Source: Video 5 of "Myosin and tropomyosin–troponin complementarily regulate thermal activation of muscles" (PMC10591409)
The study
The authors use a focused infrared laser (1,455 nm) to heat muscle proteins rapidly under the microscope, and test how temperature affects contraction in isolated myofibrils and filament movement in an in vitro motility assay, with skeletal or cardiac proteins, with or without calcium.

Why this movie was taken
It is the calcium-containing (activating, pCa 5) condition for fast skeletal thin filaments on fast skeletal myosin. There are no cells: rabbit actin filaments labelled with rhodamine-phalloidin (bright lines) and reconstituted with tropomyosin-troponin lie on a coverslip coated with unlabelled heavy meromyosin, with ATP. Rhodamine fluorescence also depends on temperature. Single fluorescence panel, 30 frames per second, clock at top left running from 0 to 6.93 s. Start temperature 23°C. The laser is focused at a yellow circle, at the high level; the stated heating period for skeletal myosin is 2 s. The temperature rise is 17, 16 and 14°C at 10, 30 and 50 µm from the focus. Scale bar 10 µm.

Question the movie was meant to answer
What do the filaments do before, during and after local heating when calcium is present?

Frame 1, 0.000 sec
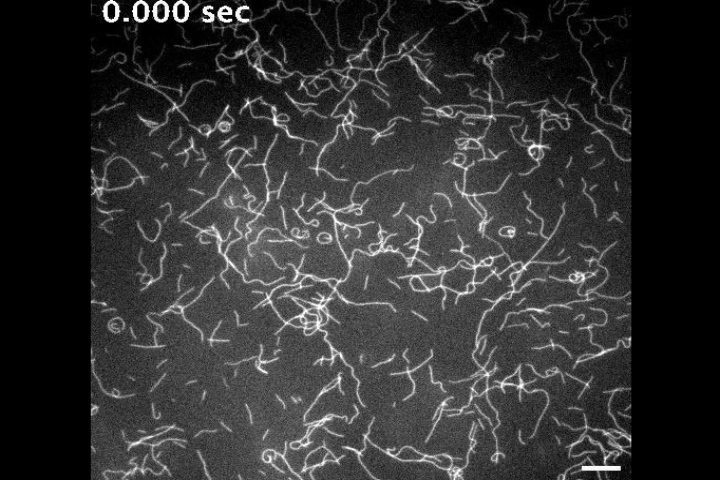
The system is fast skeletal contraction reduced to its sliding step: heavy meromyosin heads, unlabelled and fixed to the glass, pull on rhodamine-phalloidin-labelled actin filaments carrying tropomyosin and troponin. Each head binds actin, releases phosphate and ADP as it strokes, then detaches when it binds new ATP. Troponin-tropomyosin gates access to actin: without calcium, tropomyosin hinders strong myosin binding. At pCa 5, calcium on troponin C lets tropomyosin shift and expose those sites, so these filaments should be switched on already at 23°C. The experiment asks what a fast rise of about 14–17°C adds once calcium has opened the gate. Warming should speed the myosin cycle and hence sliding; rhodamine should also dim, which would report temperature rather than filament loss.

No heating circle is present yet, so this is the baseline. The filaments lie sharply in focus along the surface, consistent with being held by myosin. They range from pieces of a few micrometres to long, bent strands that cross or bundle. Several are curled into tight rings, which in other motility assays often form when myosin keeps driving a filament whose front is deflected or pinned. That suggests sliding, but a single frame cannot show motion or speed.

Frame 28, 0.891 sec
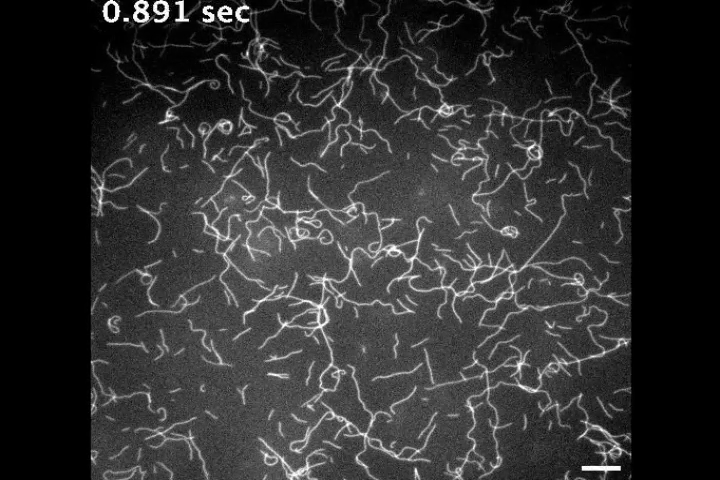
Myosin is already driving the thin filaments at 23°C, which confirms the sliding that the first frame could only suggest. Filaments snake forward along their own length, and their tails follow the curves their fronts laid down. The tail of one long strand above the centre of the field retreats along its track by about 5–6 µm in 0.89 s, a rough baseline of 6 µm/s. Neighbouring filaments head in different directions, so flow is not carrying them. Each filament's polarity sets its course, because heads stroke toward the barbed end and many weakly coordinated heads pass it along.

No heating circle or general dimming has appeared, so calcium is sufficient for this motion: it probably keeps tropomyosin shifted enough for heads to cycle on actin. Several rings stay in place, while one near the left edge opens into a C, as expected if a curled filament keeps being driven. Heating should therefore speed up a system already switched on.

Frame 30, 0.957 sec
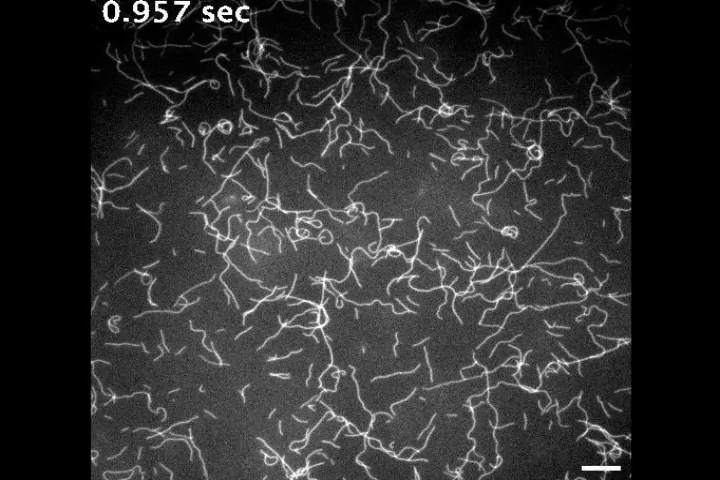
Myosin keeps sliding the calcium-activated filaments at 23°C, with no sign yet of a change in pace. In 0.066 s the baseline of about 6 µm/s predicts only 0.4 µm of travel, and the freely moving filaments shift by about that much, mostly 0.2–0.6 µm, while most rings and crossings hardly move. Single steps are near the measuring limit, but taken together the filaments show no acceleration.

Even this brief advance probably needs many strokes. Single skeletal heads in other work move actin roughly 5–10 nm per stroke, so at this speed a head can stay attached for only about 1–2 ms before it would hold the filament back. Detachment, rather than calcium access, is therefore a plausible speed limit here. The haze between filaments brightens by about a tenth, but the rhodamine on the filaments does not change; warming would dim both. With no heating circle present, this interval still belongs to the unheated baseline.

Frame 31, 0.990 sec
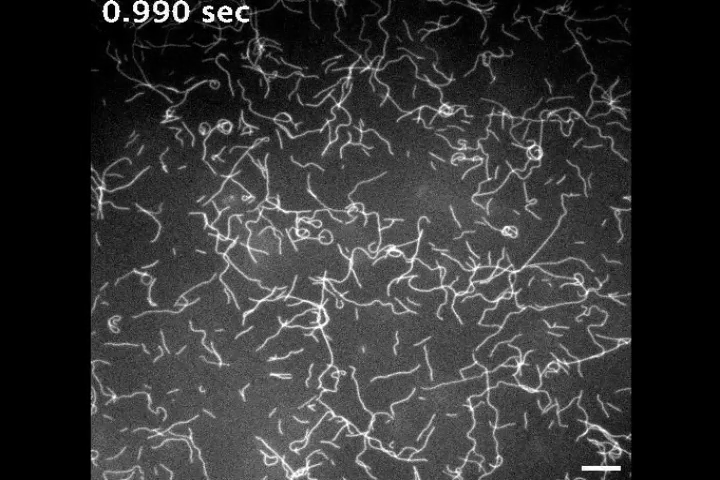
Myosin shows no visible change in how it drives the thin filaments over this single 0.033 s step. At the baseline of about 6 µm/s they should advance only 0.2 µm, and free ends shift by about that little or not measurably, while rings and crossings keep their shape. Rhodamine brightness holds and no heating circle has appeared, so there is no evidence of warming yet.

The filaments also stay sharply in focus on the surface, although each head probably spends most of its cycle detached. In solution studies near this temperature, actin-activated skeletal myosin completes roughly 10–20 ATPase cycles per second, so a typical head would finish less than one cycle in this interval. Even 0.2 µm of travel would therefore have to come from many heads taking turns along a filament, with enough bound at any moment to stop it diffusing away.

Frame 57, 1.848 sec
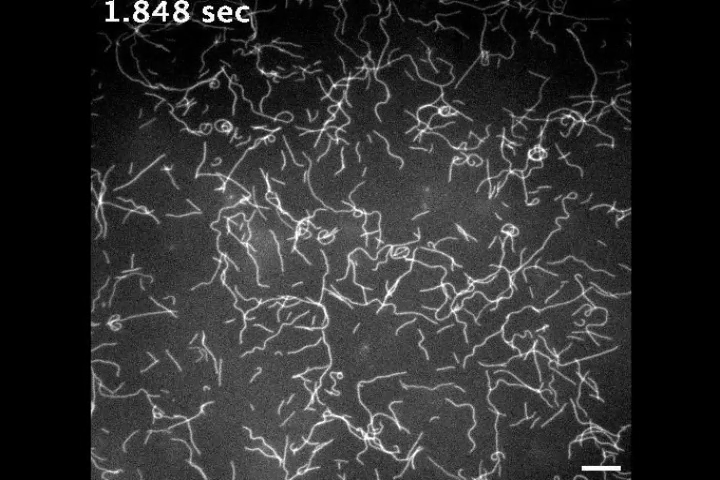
Myosin keeps the calcium-activated filaments sliding at an unheated, steady pace, so 23°C gives a usable control. One filament front emerges from the crossing left of the centre and advances roughly 5–6 µm in 0.86 s without an obvious pause, matching the baseline of about 6 µm/s. Short pieces nearby glide a comparable distance, consistent with speed being set mainly by how quickly attached heads let go rather than by how many heads pull.

The continuous travel also suggests that regulation stays on along each filament. One tropomyosin-troponin unit covers seven actins, about 38 nm, so 5 µm of thin filament carries well over a hundred units per strand; at pCa 5 enough are probably open at any instant that local flickers do not stall it. Several rings persist in place while free filaments move around them, probably because their strands are trapped or driven in circles. With no heating circle or general rhodamine dimming, nothing yet reports warming.

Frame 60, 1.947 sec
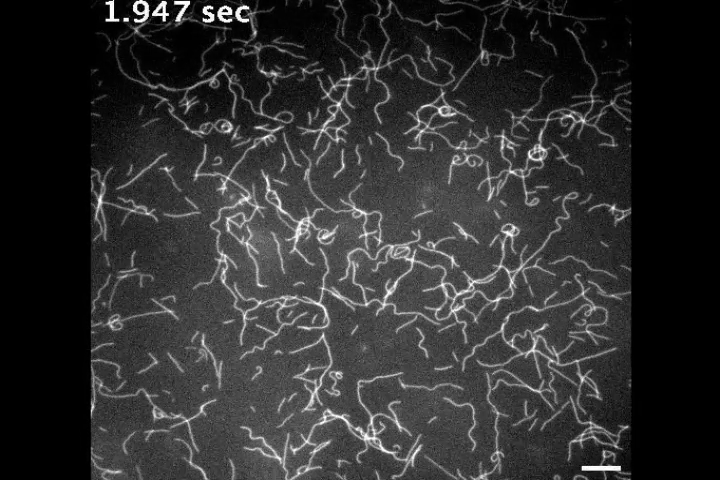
Myosin keeps moving the calcium-activated filaments at their 23°C pace, with no visible acceleration. At the baseline of about 6 µm/s they should travel roughly 0.6 µm in this 0.099 s. The free ends of several filaments, including a nearly straight one left of centre, shift by about that much, each along its own axis, while most rings and crossings change little. There is no heating circle and no general rhodamine dimming, so this is still the control period.

This interval is probably long compared with the turnover of calcium on individual troponins: in other work, fast skeletal troponin C's regulatory sites release calcium within milliseconds to tens of milliseconds. At pCa 5, free calcium (10 µM) can rebind quickly, so the filament probably stays on as a dynamic average rather than by being locked open. The steady sliding fits that picture but cannot resolve the exchange itself.

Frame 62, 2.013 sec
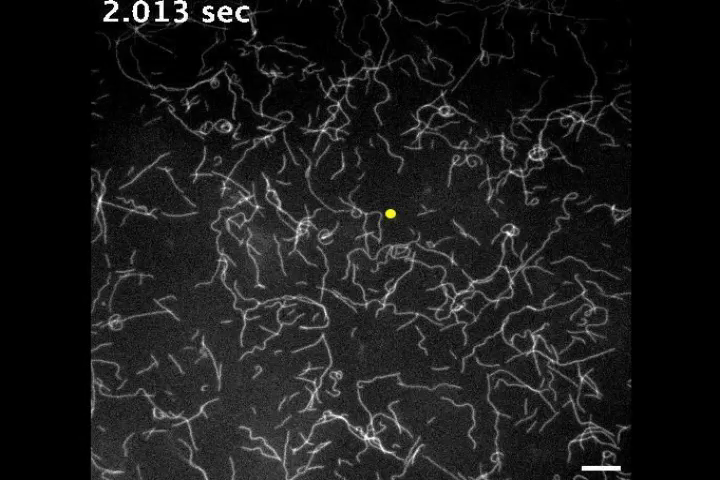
The preparation is now heating: as the heating circle appears at 1.980 s, rhodamine begins to dim, and by 2.013 s it has dimmed strongly across the field. Filaments keep their shapes, positions and sharp focus, so they have not been lost or pulled off myosin. The drop is too abrupt for ordinary bleaching and fits warmer rhodamine emitting less light. Its wide reach agrees with the stated rise of 17°C at 10 µm and still 14°C at 50 µm.

Myosin goes on sliding the calcium-activated filaments. A short one beside the focus and a straighter one near the left edge each advance about 0.6–0.8 µm in 0.066 s, against 0.4 µm expected at 23°C. That hints at acceleration, but the interval includes unheated time and the error is nearly as large as the difference. With calcium having already opened access to actin, any gain would probably come largely from faster ADP release and ATP-driven detachment, which let heads let go sooner.

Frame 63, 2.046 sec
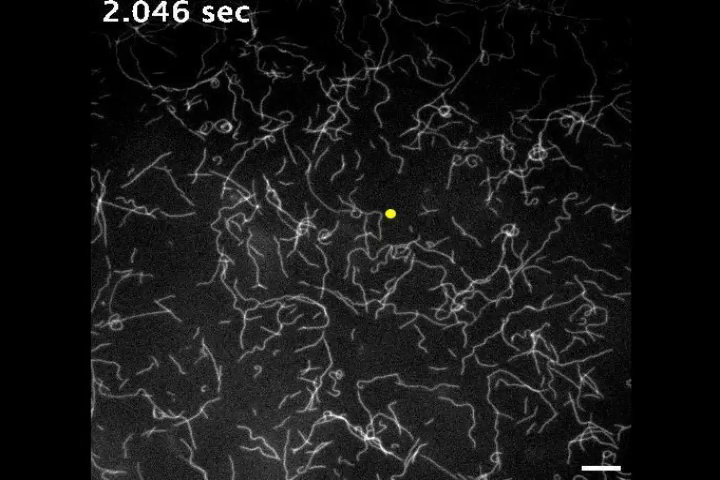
Myosin now drives the calcium-activated filaments clearly faster, so the acceleration that was only hinted at 0.033 s ago looks real. Free filaments advance mostly 0.3–0.6 µm in this single 0.033 s step, against 0.2 µm expected at 23°C: typically about 15 µm/s, or two to three times baseline, with considerable error for any one filament. They move along their own axes in different directions, ruling out drift or a convective sweep, while many crossings and rings hold their places.

Rhodamine on the filaments dims a little further and the haze between them more so, so the proteins are probably still warming and the speed may not have settled. It has nevertheless risen within tens of milliseconds of heating, as expected if warmth acts directly on the cycling heads. If the stroke stays 5–10 nm, attachment must shorten to roughly 0.3–0.7 ms, probably through faster ADP release and ATP-driven detachment. Faster regulatory switching could contribute, but this frame cannot separate the two.

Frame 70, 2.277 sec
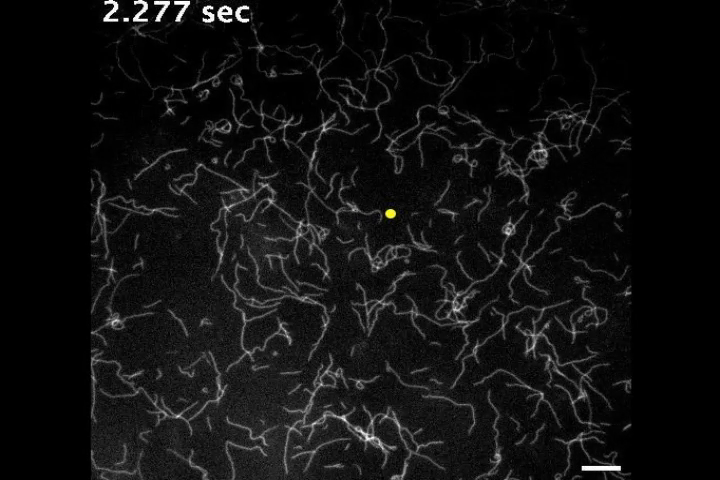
Myosin keeps driving the calcium-activated filaments fast for 0.23 s, and their speed climbs a little more before it levels off. From about 15 µm/s in the last step, most free filaments settle near 20 µm/s by roughly 2.15 s, over three times baseline. The tail of the hooked filament beside the focus fits this: it retreats steadily along its own bend by about 4–5 µm, against 1.4 µm expected at 23°C. Rhodamine keeps dimming over the same time, though far more slowly than at onset, so the extra speed probably reflects the last part of the warming.

Filaments stay sharp and surface-bound despite the speed, so enough heads must still be attached to hold them. Probably warming speeds attachment as well as detachment, so the bound fraction does not collapse. Calcium regulation also appears to hold, since filaments do not stall. The faster drive rearranges the strands: one above the focus doubles into a narrow loop, and a ring left of it opens into crossing strands, probably because heads keep pushing where a filament front is deflected.

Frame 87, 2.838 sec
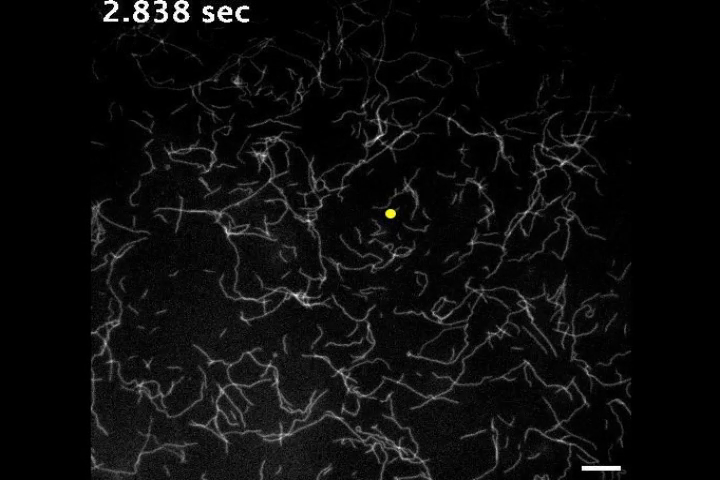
Heat-accelerated myosin keeps driving the calcium-activated filaments and has now rebuilt most of the filament pattern. At about 19 µm/s a free filament would cover roughly 10–11 µm in this 0.56 s, against 3.4 µm at 23°C, so short filaments should move well beyond their own lengths. Few can be matched from start to end, but in smaller time steps they slide along their axes in mixed directions, without any general stall. Rhodamine stays dim with little further change, so the temperature is probably near its plateau.

Many rings that persisted at 23°C have now opened, and the looped cluster below the focus unravels into curved strands and short pieces. Those rings were therefore not permanently trapped. Faster driving probably lets fronts escape, while pushing against pinned points may also snap strands; crossings hide which occurred. Filaments remain sharp and surface-bound, so heads still hold them and heating has not visibly impaired motility.

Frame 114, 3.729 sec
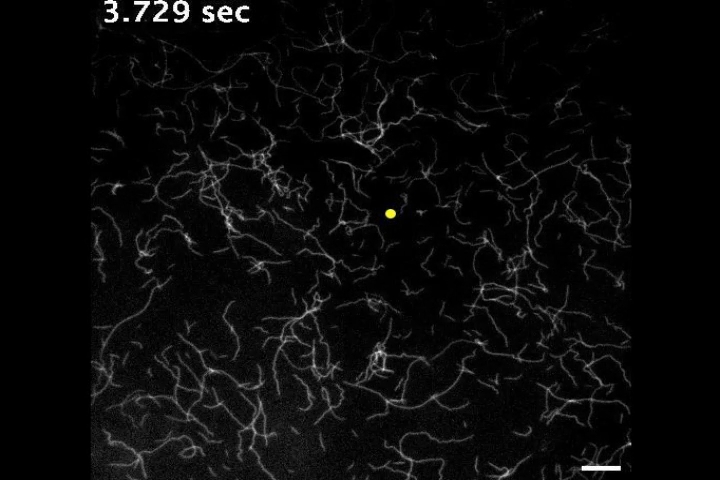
Myosin holds its heat-accelerated pace, with no sign of fatigue or heat damage after about 1.7 s of warming. One isolated hooked filament below and left of the focus shows this best: from 3.300 s its tail retreats along its own track by roughly 9 µm in 0.43 s, at similar rates throughout, while its front advances. That is about 21 µm/s, the same as most free filaments in the field and three to four times baseline. It lies some 50 µm from the focus, where the rise should be about 14°C, so it runs near 37°C, close to a rabbit's body temperature. This implies a Q10 of about 2.4.

Rhodamine stays dim, fading only slowly, consistent with a held temperature. Elsewhere an arched filament appears to curl into a ring and reopen within about 0.4 s, and strands gather into a persistent tangle below the focus, probably where fronts are pinned while heads keep pushing. Filaments stay surface-bound and moving, so calcium activation evidently survives the heat.

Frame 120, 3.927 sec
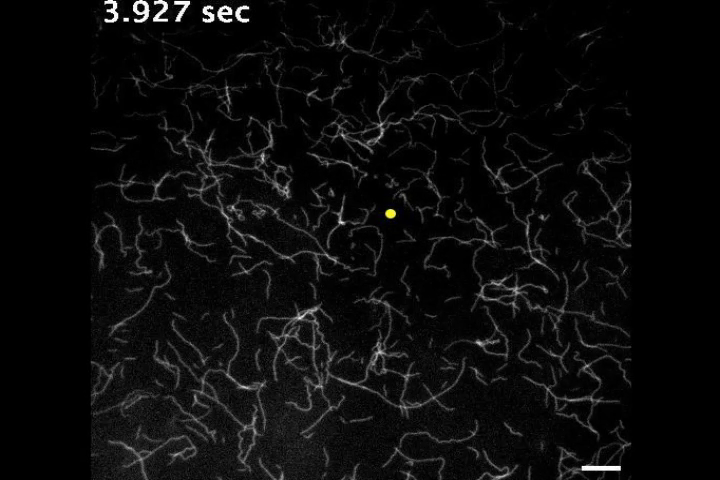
Heat-accelerated myosin keeps its pace to the end of the stated 2 s heating period. A long strand near the left edge, roughly 60 µm from the focus, and a filament leaving a small crossing left of the focus each advance about 4 µm in 0.198 s, or roughly 20 µm/s. Their similar speeds fit a shallow temperature gradient: with Q10 near 2.4, a 2°C difference would change speed by only about 20%. Rhodamine stays dim until the last frame, where it brightens slightly although the circle remains. Heating has probably just stopped during that exposure, and the proteins are still warm.

Short filaments left of the focus now curl into rings some 2–3 µm across. Bending a regulated filament into such a ring probably costs only a few tens of kT, roughly the energy of a few ATP molecules, so cycling heads can easily supply it when a front is deflected. New rings while others open suggest curling depends on local obstacles as well as speed. Elsewhere sliding continues, showing that calcium regulation still permits movement.

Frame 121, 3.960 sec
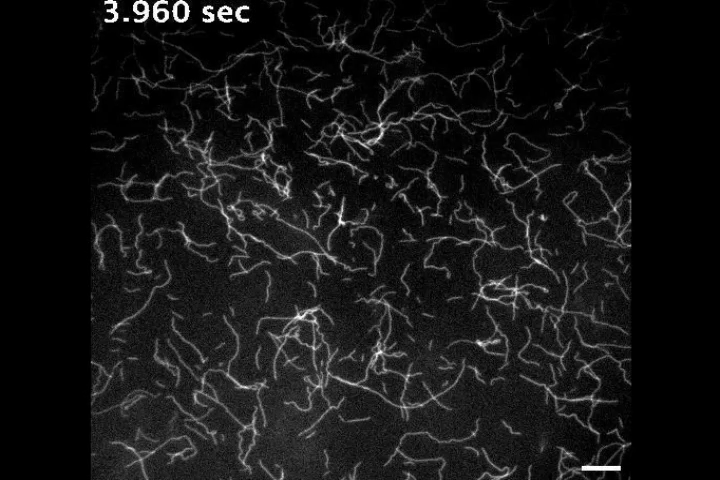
The proteins have begun to cool: the heating circle is gone at 3.960 s, after about 2 s, and rhodamine brightens strongly across the field within one 0.033 s step. Filaments that were faint reappear on nearly the same tracks, so the earlier dimming was largely thermal and reversible, not bleaching or loss of filaments. Such rapid cooling is plausible because heat diffuses across 100 µm of water in roughly 20 ms, though full recovery to 23°C may take longer.

Myosin still moves the thin filaments, but unevenly: two short pieces below the focus glide about 0.7–0.8 µm, while a bent one nearby shifts 0.4 µm or less. The interval may mix warm and cooling time, so slowing cannot yet be judged. Cooling should slow ADP release and ATP-driven detachment, but calcium still holds regulation on. Sliding should therefore fall back toward 6 µm/s rather than stop, provided the heat has caused no lasting damage.

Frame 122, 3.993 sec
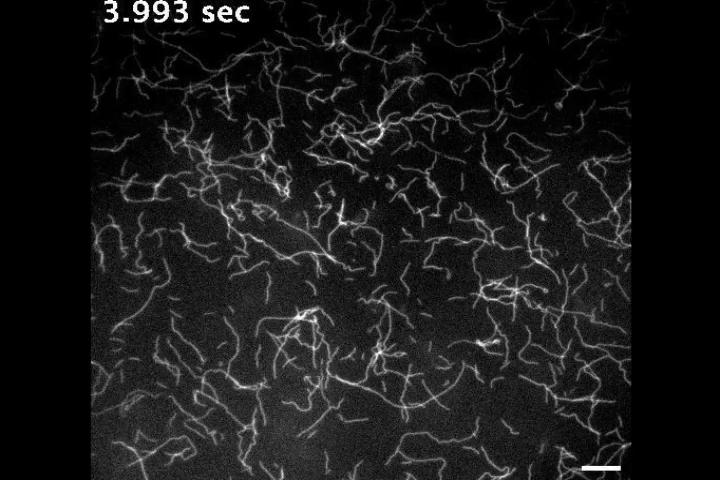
Myosin is slowing as the proteins cool, but it does not stop. In this first full 0.033 s without the heating circle, most free filaments that can be followed shift about 0.25–0.5 µm along their own axes. That averages roughly 12–13 µm/s, between the hot pace of about 20 µm/s and the 23°C baseline of 6 µm/s. The error on any one filament is large, but the filaments as a group are clearly slower than one step earlier.

Rhodamine on the filaments brightens slightly further after the previous step's strong jump, and has regained about 70% of what it lost. The rest, with sliding still near twice baseline, suggests that a substantial share of the warmth remains. Heads should respond within one or two cycles: as ADP release and ATP-driven detachment slow, each stays attached longer and holds the filament to a lower speed. No filament visibly stalls or lifts off, consistent with calcium keeping regulation on throughout cooling. Tangles and crossings built during heating persist because cooling changes the drive, not the obstacles.

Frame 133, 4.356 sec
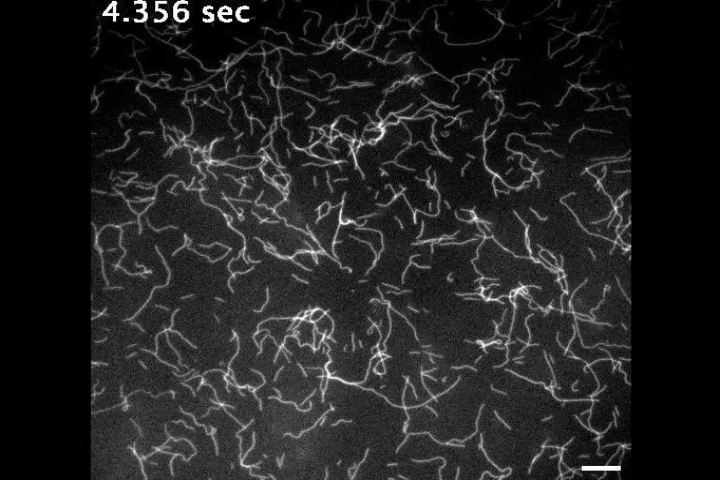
Myosin now drives the calcium-activated filaments at less than half the hot pace, which confirms the slowing. Free filaments typically advance about 3.4 µm in 0.363 s, an average of roughly 9–10 µm/s, and they slow within the interval, from about 12 µm/s at its start to 8–9 µm/s at its end. An isolated filament below and left of the former focus fits this: its tail seems to retreat more slowly later on.

Speed has therefore not yet returned to the 6 µm/s baseline. With a Q10 near 2.4, the remaining excess would need some 4–5°C of lingering warmth, perhaps in the glass and surrounding fluid. Rhodamine agrees: the filaments keep brightening through this interval but still fall short of their unheated level. The decline in speed alongside rhodamine recovery suggests heads that simply follow temperature, rather than a separate, slower return of regulation. Filaments stay surface-bound and keep bending, and a small loop closes to the left of the former focus. Calcium regulation remains on, and heating has not disabled the motors.

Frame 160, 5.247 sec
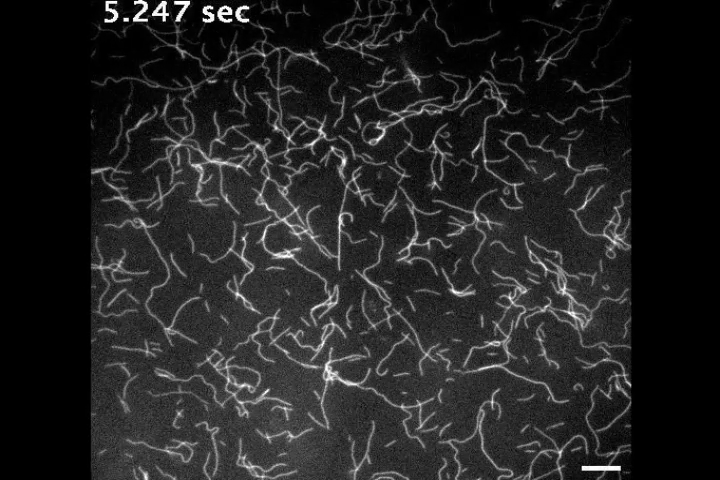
Myosin keeps sliding the calcium-activated filaments about 1.3 s after heating ended, so motors and regulation have survived. At the hot pace of 20 µm/s, free filaments would travel about 18 µm in this 0.89 s; instead they slow from roughly 8 to 7 µm/s, not far above the 23°C baseline. Rhodamine on the filaments creeps back to its unheated level over the same time, so little warmth can remain. The haze between filaments stays dimmer than before heating, and so is not a simple thermometer.

One long strand just left of the former focus behaves differently: its lower end creeps only about 1–2 µm as it becomes very straight and, by 4.818 s, meets other strands at its upper end. It is probably held back between points where it is pinned or pulled in opposition. Neighbours keep moving, so this is a local mechanical brake rather than regulatory shut-off.

A ring beside it persists for about 0.4 s, then opens into a hook, and the tangle below the focus loosens into separate strands. Myosin therefore still remodels the pattern without extra heat, only more slowly.

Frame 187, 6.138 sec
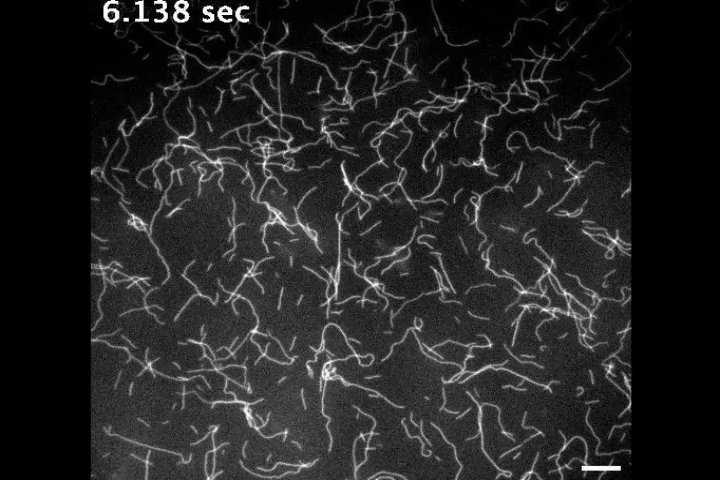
Myosin keeps the calcium-activated filaments sliding about 2.2 s after heating ended, a little more slowly than in the last interval. Freely moving filaments typically cover 6.5–7 µm/s, only some 10–15% above the 23°C baseline, so recovery is nearly complete. Rhodamine is essentially steady, so little heat probably remains.

The taut strand is still slowed rather than stopped. Its lower end advances about 2 µm in 0.43 s, or 4 µm/s, then joins strands below. Its upper end stays linked to the strands above until about 6.0 s, when that link parts. Probably heads kept pulling against a drag until the link slipped or broke; in other work, resisting load slows ADP release and so detachment.

A knot of tight loops forms near the left edge, and the tangle below the focus keeps a compact core. Such snags therefore arise without extra heat, while movement elsewhere shows that regulation remains on.

